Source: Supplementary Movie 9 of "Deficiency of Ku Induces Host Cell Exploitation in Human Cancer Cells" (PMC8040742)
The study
The authors reduce or delete Ku70, one subunit of the Ku70/Ku86 DNA-end-binding protein used in DNA double-strand break repair and telomere protection, in human cancer cell lines, and film how the cells behave and interact with their neighbours.

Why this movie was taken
It is the Ku70 knockdown experiment in DAOY, a human desmoplastic cerebellar medulloblastoma line. Cells carry Palm-EGFP (green, membrane-targeted) and a doxycycline-inducible shRNA against Ku70 with a TurboRFP reporter (red, shRNA expression). The methods give 1 µg/ml doxycycline for 5 days to induce the shRNA. Left panel: phase contrast; right panel: the same field merged with green and red fluorescence (layout judged from the frames). DAOY cells were imaged every 4 min for up to 48 h; the printed clock, read as h:min:s, runs from 00:00:00 to 45:52:00. Scale bar 25 µm. Orange arrows are the authors' marks; the caption does not say what they point to.

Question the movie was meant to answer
How do DAOY cells with induced Ku70 shRNA move, change shape and interact with neighbouring cells over about two days?

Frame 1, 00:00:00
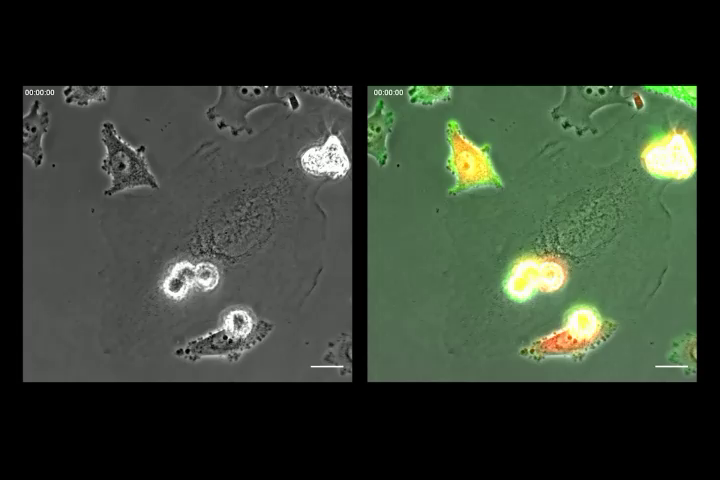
These are DAOY medulloblastoma cells, which normally spread on the substrate through integrin adhesions, crawl with actin-driven protrusions, and round up to divide. Ku70 pairs with Ku86 to bind broken DNA ends for non-homologous end joining and to protect telomeres. Its loss could leave persistent damage, which in other cells can cause arrest, failed division, polyploidy, senescence or death. Yet human TREx-293 cells that lost Ku70 died without critical telomere shortening or a significant rise in unrepaired breaks (PMC10374653), so damage may not be the whole story. The movie asks how such cells then move and treat their neighbours.

The population is already heterogeneous. A very large, thinly spread cell appears to occupy the centre, with a granular interior and a faint lamella reaching well over 100 µm; a polyploid or senescent-like state is plausible, but this frame cannot establish it. It shows little Palm-EGFP or TurboRFP, perhaps because signal is spread thin, so its knockdown status is uncertain. A compact polygonal cell nearby carries Palm-EGFP at its margin and TurboRFP inside, reporting shRNA expression, though not Ku70 loss itself; other cells show mainly EGFP. Rounded, double-labelled cells lie on or against the giant cell, two of them paired, and another overlaps a spread TurboRFP-positive cell. They could be mitotic or newly divided, loosely attached, or dying, and their saturated brightness partly reflects thickness. Contact is visible; engulfment is not.

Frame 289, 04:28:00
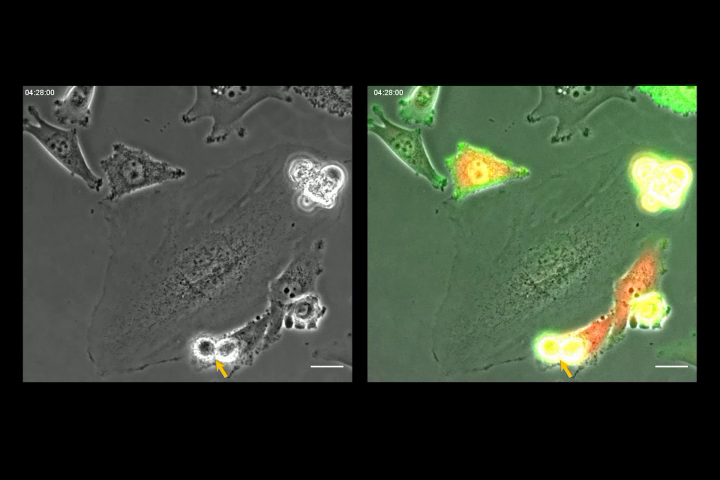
Rounded cells are regaining adhesion, and some cell-on-cell contacts persist. The cluster on the giant cell contained more than the two cells noted earlier. It tumbles as a group to the giant's lower edge and by 02:36 is a chain of three bodies; a TurboRFP-positive member then spreads from about 02:48, still bearing two compact, double-labelled bodies, and meets the neighbouring TurboRFP-positive cell. Integrin attachment and actin-driven spreading probably power this recovery. The arrow points between the two round bodies; stable riding, incomplete separation after division or early cell-in-cell contact are all possible, but internalisation is not shown.

The single round cell stays round for over 3.5 h, then flattens with a ruffled margin beside its host. This argues against it dying and against it having been engulfed; no division is seen. The cluster at the giant cell's far edge becomes lobed, perhaps by blebbing or loosening.

The giant cell stays attached, and its oval nuclear region, roughly 50 µm long, strengthens the case for polyploidy. The polygonal cell retracts a tail and repolarises as an EGFP-positive neighbour crawls up to it.

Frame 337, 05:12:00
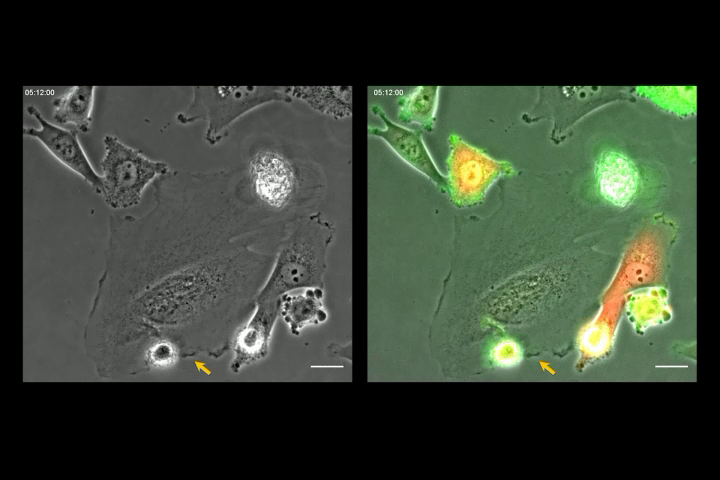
The lobed, double-labelled cluster on the giant cell is dying by lysis, so its lobes were blebs, not loosening cells. They balloon around a shrinking, granular core by 04:44. Most TurboRFP then disappears between 04:48 and 04:56, while Palm-EGFP stays on the core and the pale bleb ghosts. Rupture of the plasma membrane would explain this, releasing soluble TurboRFP but retaining lipid-anchored EGFP. Primary necrosis, pyroptosis and late apoptosis remain possible, and a link to Ku70 loss is unproven.

The paired round bodies part between 04:32 and 04:44. One briefly spreads an EGFP-rich lamella over the giant cell, then retracts it, rounds up and moves off, so it was not internalised. The other remains bright on the elongated TurboRFP-positive cell, whether riding on it, inside it or simply its thick cell body.

The ruffled cell beside that host now bears larger, phase-dark knobs but keeps TurboRFP, suggesting stress with an intact membrane; its recovery is less certain than I said. The giant cell's nuclear region shifts toward the departing cell, consistent with slow repolarisation.

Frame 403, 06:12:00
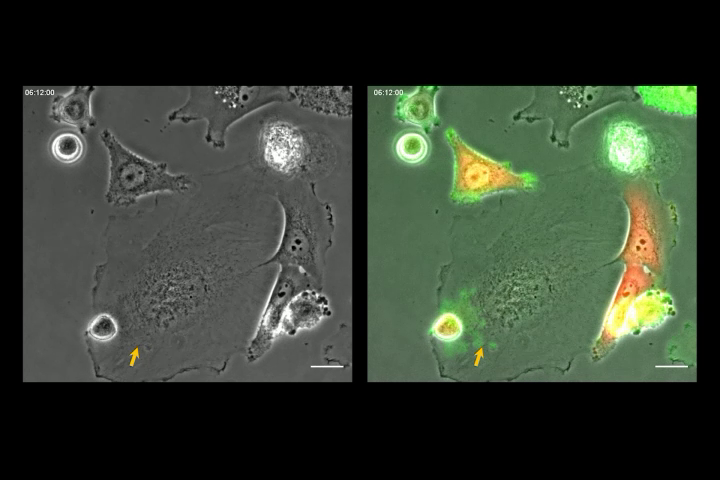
The departing double-labelled cell is cycling between adhesion and rounding. It flattens at the giant cell's lower edge by 05:36, rounds again by 05:52, then climbs the margin while extending a Palm-EGFP-rich lamella toward the giant nucleus. From 05:52 a small EGFP patch appears separately over the giant cell, where the arrow now points. It could be membrane torn off at an adhesion, transferred membrane or a thin protrusion; uptake is not shown.

The giant nucleus broadens, and its outline fades by 06:12 while the cell stays flat. Nuclear envelope breakdown at mitotic entry is possible, but so is a change in nuclear shape or focus.

The EGFP-positive spindle-shaped neighbour becomes a smooth sphere between 05:52 and 06:04, probably mitotic rounding, freeing the polygonal cell to pull itself into a triangle.

The bright body on the TurboRFP-positive cell proves to be a separate cell: it flattens, showing its own nucleus and a boundary with its host, so it was neither engulfed nor the host's cell body. The knobbed cell now presses against it.

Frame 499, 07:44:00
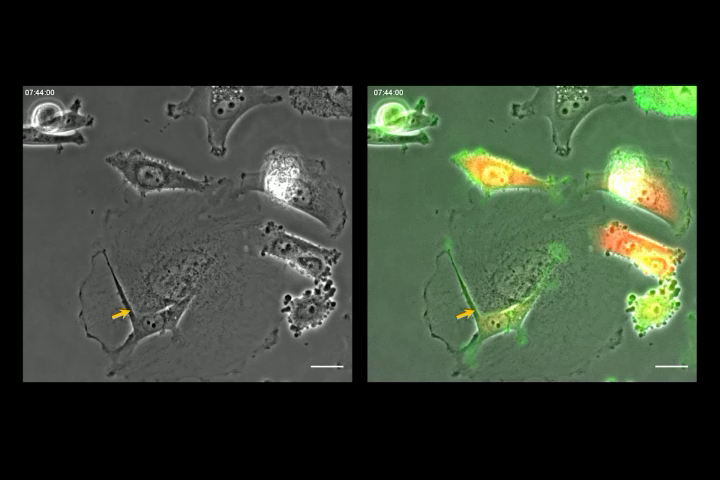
The double-labelled cell has regained firm adhesion and is crawling across the giant cell's territory. It re-spreads at the margin by 06:32, then sends a Palm-EGFP-rich protrusion around the giant nucleus, stretching by 07:44 into a curved body with a thin trailing process, now arrowed. Actin-driven protrusion with a slowly released rear adhesion probably explains this shape. The frames cannot tell whether it passes over or under its neighbour, but its elongated outline argues against engulfment. The giant nucleus is clearly outlined again by 06:44, so my suggestion of mitotic entry was probably wrong.

The EGFP-positive sphere divides by 06:32 into two daughters that adhere beside their neighbour, confirming mitotic rounding. A sphere seen there at 07:44 may be another mitosis.

The upper TurboRFP-positive cell breaks contact with its partner by 06:44. The lysed remnant abruptly shifts onto it by 07:28, perhaps pulled by its lamella; clearance is not shown, and the apparent double label there is overlap. The bright passenger below rounds, then flattens again. The knobbed cell persists.

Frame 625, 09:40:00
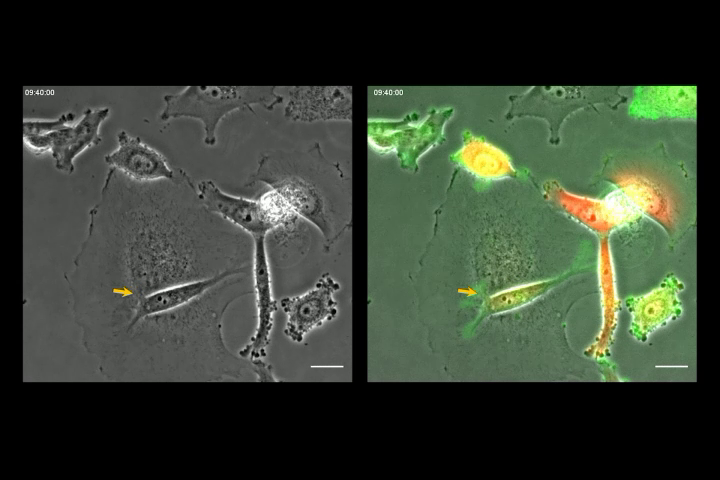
The double-labelled cell keeps changing its direction of polarity while exploring the giant cell's territory. It frees its trailing process by 08:04, shortens against the giant nucleus by 08:24 with Palm-EGFP concentrated at its ends, then sends out thin lamellae in several directions. One fan dominates at 09:00 but is withdrawn; by 09:40 the cell is a spindle reaching toward the TurboRFP-positive pair. Competing actin-driven fronts probably drive this. The giant nucleus curves around the cell at 08:24, suggesting local compression. Even that close nesting was reversible, so stable engulfment remains unsupported.

The former host crawls to the upper TurboRFP-positive cell by 08:24, while its passenger crawls the other way and stretches into a thin column. Their persistent junction suggests adhesion under traction, though incomplete separation is possible. The polygonal cell meets the host's protrusion at about 09:24, then retracts, resembling contact inhibition.

Similar knobs on crawling cells weaken my reading of them as stress. The sphere beside the earlier daughters was mitotic: it becomes two rounded bodies by 08:12, and both flatten by 08:40.

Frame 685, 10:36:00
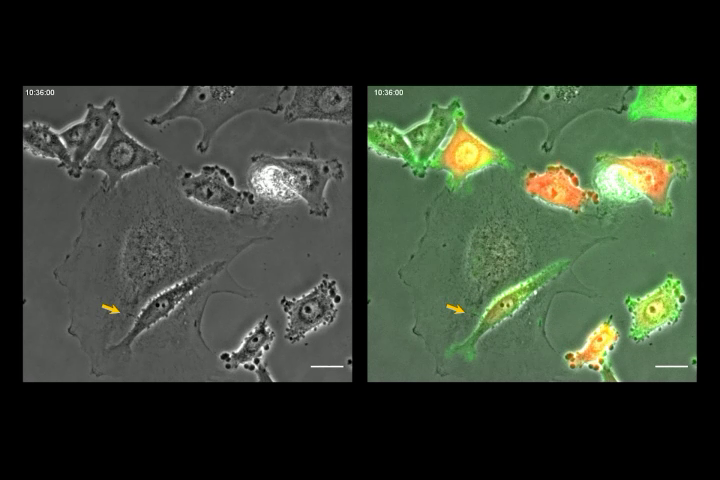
Contacts under tension are giving way, and the released cells recoil. The former passenger's neck thins at its junction with the host by 10:00, then parts by 10:08; the passenger shortens to about half its length within those 8 min, probably through elastic recoil and actomyosin contraction. Both cells keep their TurboRFP and stay adherent, so neither has obviously ruptured. A reversible adhesion or delayed abscission would both fit.

The double-labelled spindle had its fan against that neck. It withdraws the fan as the neck parts, gathering Palm-EGFP into a knob at its tip by 10:20, and then extends its opposite end; contact loss may have triggered the switch. It remains outside the giant nucleus, and the giant cell's nearby margin retracts into concave arcs.

Between 10:20 and 10:28 the host pulls away from the upper TurboRFP-positive cell, whose broad lamella collapses before re-spreading. The lysed remnant stays against the upper cell, uncleared. The polygonal cell withdraws its protrusion from the host and meets the EGFP-positive cells along a straight border.

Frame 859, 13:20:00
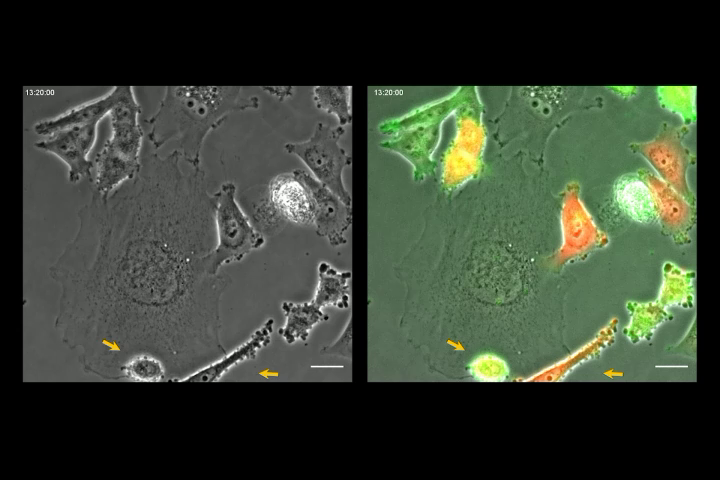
TurboRFP-positive cells are still completing division, so shRNA induction has not stopped them cycling here, though the reporter cannot show how much Ku70 remains. Three round up and divide within about two hours: the upper cell beside the lysed remnant (round at 11:28, two daughters by 11:56), then the polygonal cell and the knobby double-labelled cell away from the giant (both round at 11:56, paired by 12:24). All the daughters re-adhere and spread by 13:20, so knobs do not mark dying cells. The upper cell's Palm-EGFP-positive edges, and its double label when round, suggest it carries EGFP itself, correcting my overlap reading.

The double-labelled cell at the giant's margin follows a different course. It fans out at 11:08 and contracts by 11:28 into two parts: a grey dome holding its nucleus and a thick, bright body behind a sharp boundary. They stay side by side until 12:52, then collapse into one compact outline without any visible division. One folded, poorly adhering cell would explain this, and a nucleus seen in the compact body just after the dome disappears supports it; a second cell overlapping from below is the alternative. Engulfment is not shown. The former passenger, newly arrowed, stretches into a long column. The giant nucleus stays intact, and the remnant remains uncleared against the daughters.

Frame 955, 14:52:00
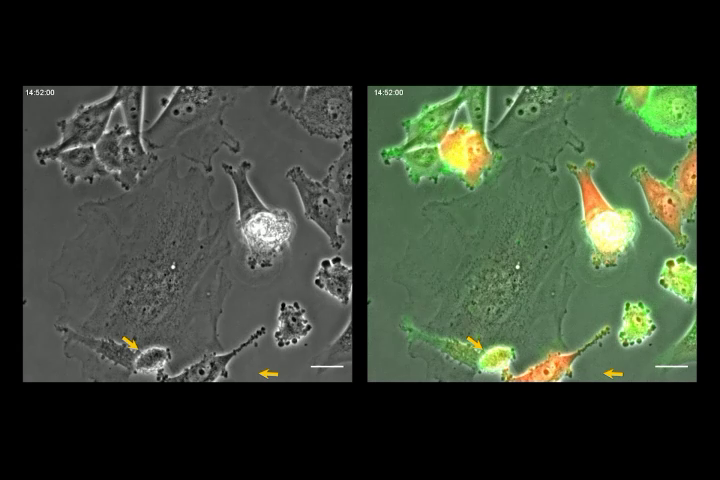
The lysed remnant is changing partners but is still not being cleared. It stays against the daughters until 14:16, then shifts onto the TurboRFP-positive former host by 14:36 and lies over it by 14:52. That host had released its tail from the giant cell and repolarised into a wedge with a broad, knobby front, which probably caught and pulled the sticky debris. The double label there is overlap; engulfment would need a phagocytic cup or shrinking debris.

The arrowed double-labelled cell sends a Palm-EGFP-positive lamella along the giant's margin from 13:36, which lengthens into a tapered process, yet its thick, ring-edged body stays compact. One partly spread cell, or a second cell overlapping it, would both fit. The giant's nuclear outline fades again as the granular region shifts toward it; the cell stays flat, so focus or deformation is likelier than mitosis.

The knobby daughters separate between 14:36 and 14:52, consistent with late abscission. The former polygonal cell's daughters abruptly bunch against their EGFP-positive neighbours, probably after losing their lower adhesion.

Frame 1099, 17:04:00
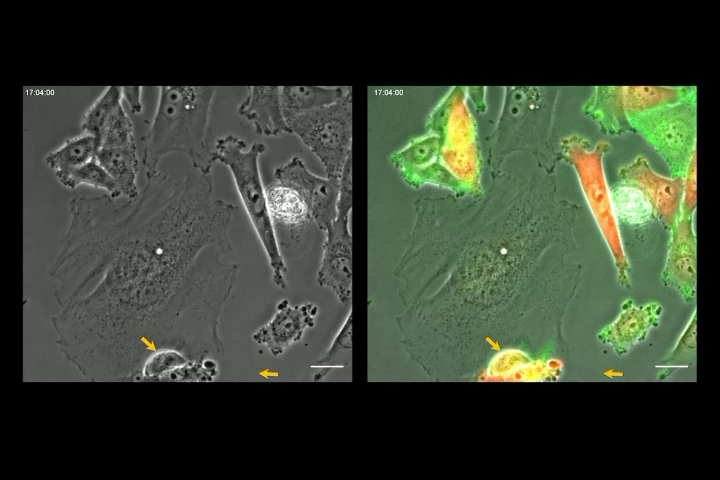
The TurboRFP-positive former host crawls free of the lysed remnant without clearing it. The host stretches into a long wedge with a broad, knobby front, and from 15:32 the remnant slips off its side. By 17:04 the remnant keeps Palm-EGFP but shows no TurboRFP of its own and has not obviously shrunk, confirming that the double label was overlap and arguing against uptake. It now lies against a neighbouring TurboRFP-positive cell, probably held by sticky membrane.

At the giant's lower edge, the arrowed cell withdraws its tapered process between 15:32 and 16:16 and becomes one rounded body, favouring one partly spread cell over two. The giant spreads into the vacated space. The former passenger's column touches the knobby EGFP-positive cell, then collapses between 16:40 and 17:04, probably by adhesion release and recoil, and bunches against the rounded cell. Their new crescent boundary could be overlap or early cell-in-cell contact; the field edge hides too much to tell.

The former polygonal cell's daughters re-spread into a tight island with their EGFP-positive neighbours.

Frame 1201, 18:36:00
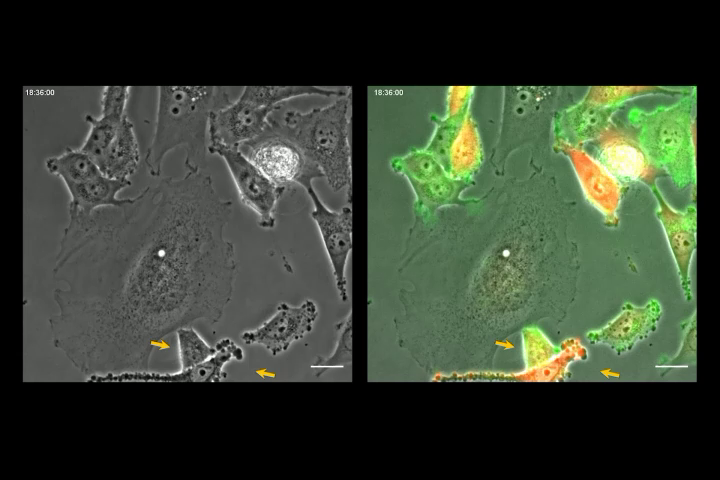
Cells here are exchanging contacts by re-spreading and by tearing rear adhesions. The former host keeps its front anchored while its tail thins, then snaps back between 18:24 and 18:36, leaving a small fragment where the tip had adhered. Actomyosin tension probably overcame the last integrin attachment. This makes torn-off membrane a credible source for the earlier EGFP patch.

The arrowed double-labelled cell flattens by 17:32, showing its own nucleus, then raises a Palm-EGFP-rich triangular lamella against the giant's margin. The former passenger extends a long, knobby process beside it. The crescent at 17:04 was therefore probably overlap, not stable cell-in-cell uptake.

The neighbouring TurboRFP-positive cell moves beneath or around the lysed remnant by 17:20 and later fans out around it. Early phagocytosis is possible, but the remnant has not clearly shrunk and no closed cup is resolved.

The giant nucleus is sharply outlined again, again arguing against mitosis. In the upper island, the TurboRFP-positive daughters stretch apart by 18:24.

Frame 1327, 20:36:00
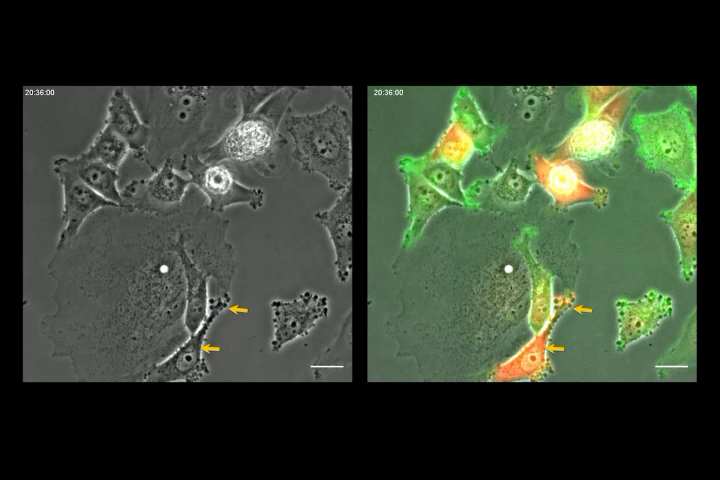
The TurboRFP-positive former host divides, so its recoil at 18:36 did not injure it. It draws in to a lens shape by 19:16, is a smooth sphere at 19:40 and is two cells by 19:56. Recovery is unequal: one daughter spreads from 20:16, while its sister stays round and by 20:36 lies over it with a bright ring. This recreates the rounded-on-spread pairs of the opening frames, so some of those may have been sisters with delayed adhesion; overlap and early cell-in-cell contact cannot be separated here.

The former passenger bridges to the knobby EGFP-positive cell, then lets go by 19:56 and swings up against the double-labelled cell. That cell, compact until 19:40, sends a Palm-EGFP-rich fan over the giant, narrows it to a strand by 20:16 and stretches into a column beside the giant nucleus. They overlap at 19:56 but have separate outlines by 20:36, so uptake is again unsupported.

The lysed remnant, still on its TurboRFP-positive neighbour, has not clearly shrunk.

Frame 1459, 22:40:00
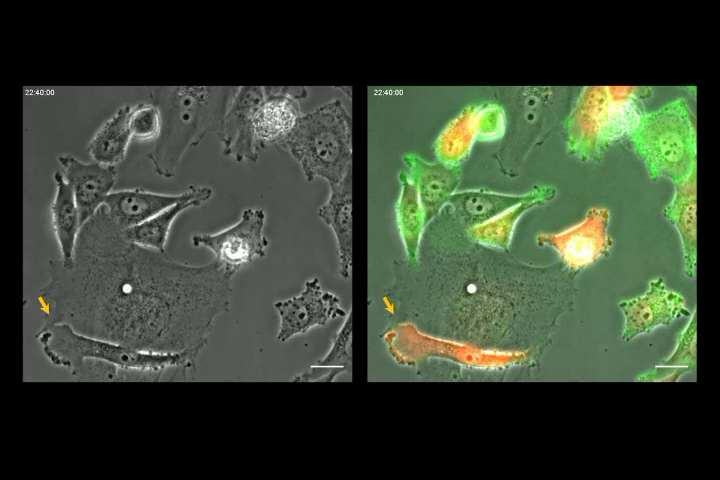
The double-labelled cell leaves the giant cell by anchoring its front and releasing its rear. Its Palm-EGFP-rich process reaches the upper EGFP-positive cell by 21:00. The nucleus-containing body stays beside the giant nucleus until 21:16, then moves about 50 µm toward that contact by 21:36. Actomyosin tension pulling against a firm front adhesion probably drives this. The cell then settles into a wedge along a straight border with its neighbour, so its long stay was not engulfment. The giant's upper margin retracts into a concave arc at the same time.

The TurboRFP-positive former passenger withdraws its process and bunches up by 21:16, then repolarises in the opposite direction. By 22:40 it stretches across the giant's lower lamella behind a broad front, now arrowed.

The former host's round daughter remains round over 2.5 h after division. At 21:36 it bulges outside its spread sister's rear edge, arguing against complete internalisation then, but they overlap again from 22:00. An upper EGFP-positive cell rounds by 22:40, perhaps for mitosis. The lysed remnant shows no clear shrinkage.

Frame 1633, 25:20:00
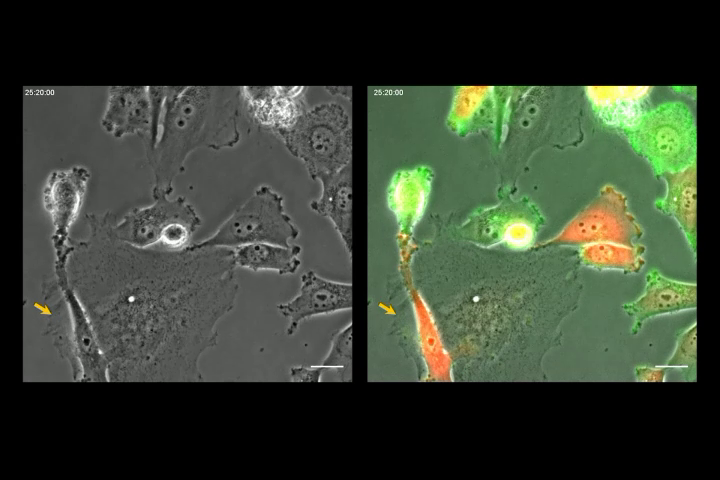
Delayed re-adhesion again resolves an apparent cell-in-cell contact. The former host's round daughter flattens between 24:00 and 24:28, about 4 h after division, and shows its own nucleus and a straight border with its sister, so she was not engulfed.

The arrowed TurboRFP-positive cell contracts its rear by 23:04, then turns and stretches along the giant's side, its knobby tip reaching the EGFP-positive clump by 25:20. The giant's thin lamella remains visible on both sides, so the two probably overlap; contact guidance could explain the path.

That clump comes from division. The spindle-shaped cell is a sphere by 23:32 and two bodies by 23:52. Its neighbour rounds by 23:40 and probably divides between 24:08 and 24:16, when its sphere breaks into smaller bodies. The daughters pack into one outline by 24:28, with an oval body inside. Sisters re-adhering on top of one another would explain it; early cell-in-cell entry also fits. The upper EGFP-positive sphere divides too, by 23:08.

The double-labelled cell becomes a sphere against its neighbour between 24:28 and 24:56, through mitosis or lost adhesion, and the neighbour's Palm-EGFP-positive lamella spreads around it by 25:20. The lysed remnant persists as its TurboRFP-positive neighbour rounds up.

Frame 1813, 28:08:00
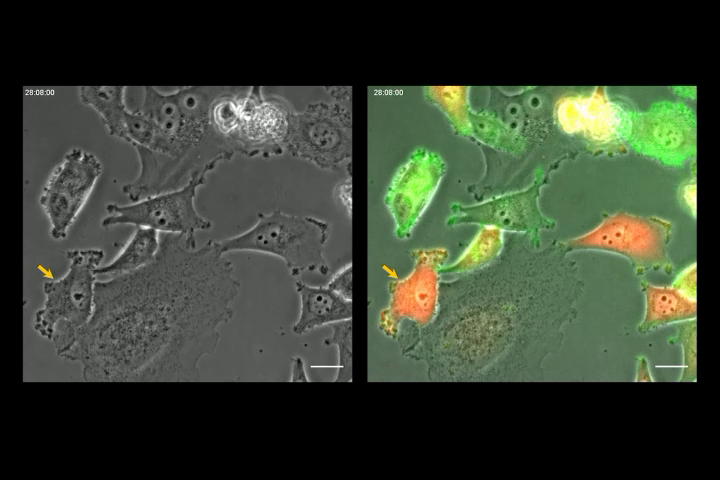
The double-labelled cell's sphere was an adhesion lapse, not mitosis: it flattens as a single body by 25:48, with no second daughter. It then slides out of its overlap with the EGFP-positive neighbour as a spindle, and by 28:08 its tail touches the arrowed cell, so again it was not stably engulfed.

The arrowed TurboRFP-positive cell swaps a long contact for a new front. Its body shortens while its link to the EGFP-positive clump thins to a strand by 26:16; a lamella widens along it at 26:44 and the link is gone by 27:12. Contraction then rounds up the body and brings it toward the old contact by 27:40, with many knobs. The giant's lamella there withdraws, probably losing adhesion or being pulled.

The clump re-spreads under a single outline, but two nucleus-like areas are visible in it by 27:40, as expected if the daughters lie over one another; an internalised cell is not excluded. Beside the lysed remnant, the sphere gives way to a smaller round body and a spread TurboRFP-positive area, suggesting division. The remnant persists. The former host's daughters part by 26:44.

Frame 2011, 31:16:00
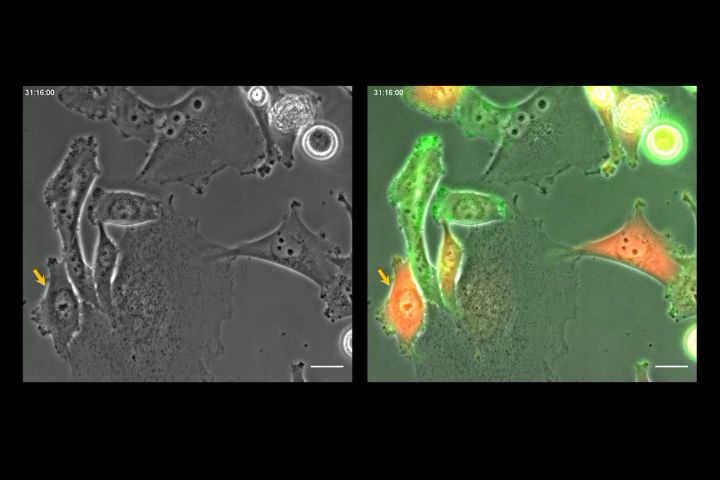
The strongly EGFP-positive daughters crawl as one column from their old site onto the giant cell by working past the arrowed neighbour. The column's narrow tip touches the arrowed cell by 28:40, and a broad, straight border forms by 29:40. TurboRFP does not visibly cross that border, so cytoplasmic fusion is unlikely. The arrowed cell withdraws its upper process by 30:12 and compacts into an oval; an EGFP-positive cell then pushes a thin, probably actin-driven, lamella through the gap. The column exceeds 100 µm by 31:16. At least three nucleus-like regions are visible from 29:40 and a notch separates its upper and lower parts by 31:16, which favours several daughters side by side and in file over an internalised body.

The weakly EGFP-positive cell above stretches until 30:44, then shortens by about half within one 4 min step, consistent with front detachment and recoil. The double-labelled cell remains a separate spindle. The giant's upper lamella advances beneath or around them.

The bright EGFP-positive cell beside the remnant contracts from 30:12 into a smooth sphere, probably entering mitosis, but has not divided. The remnant remains uncleared.

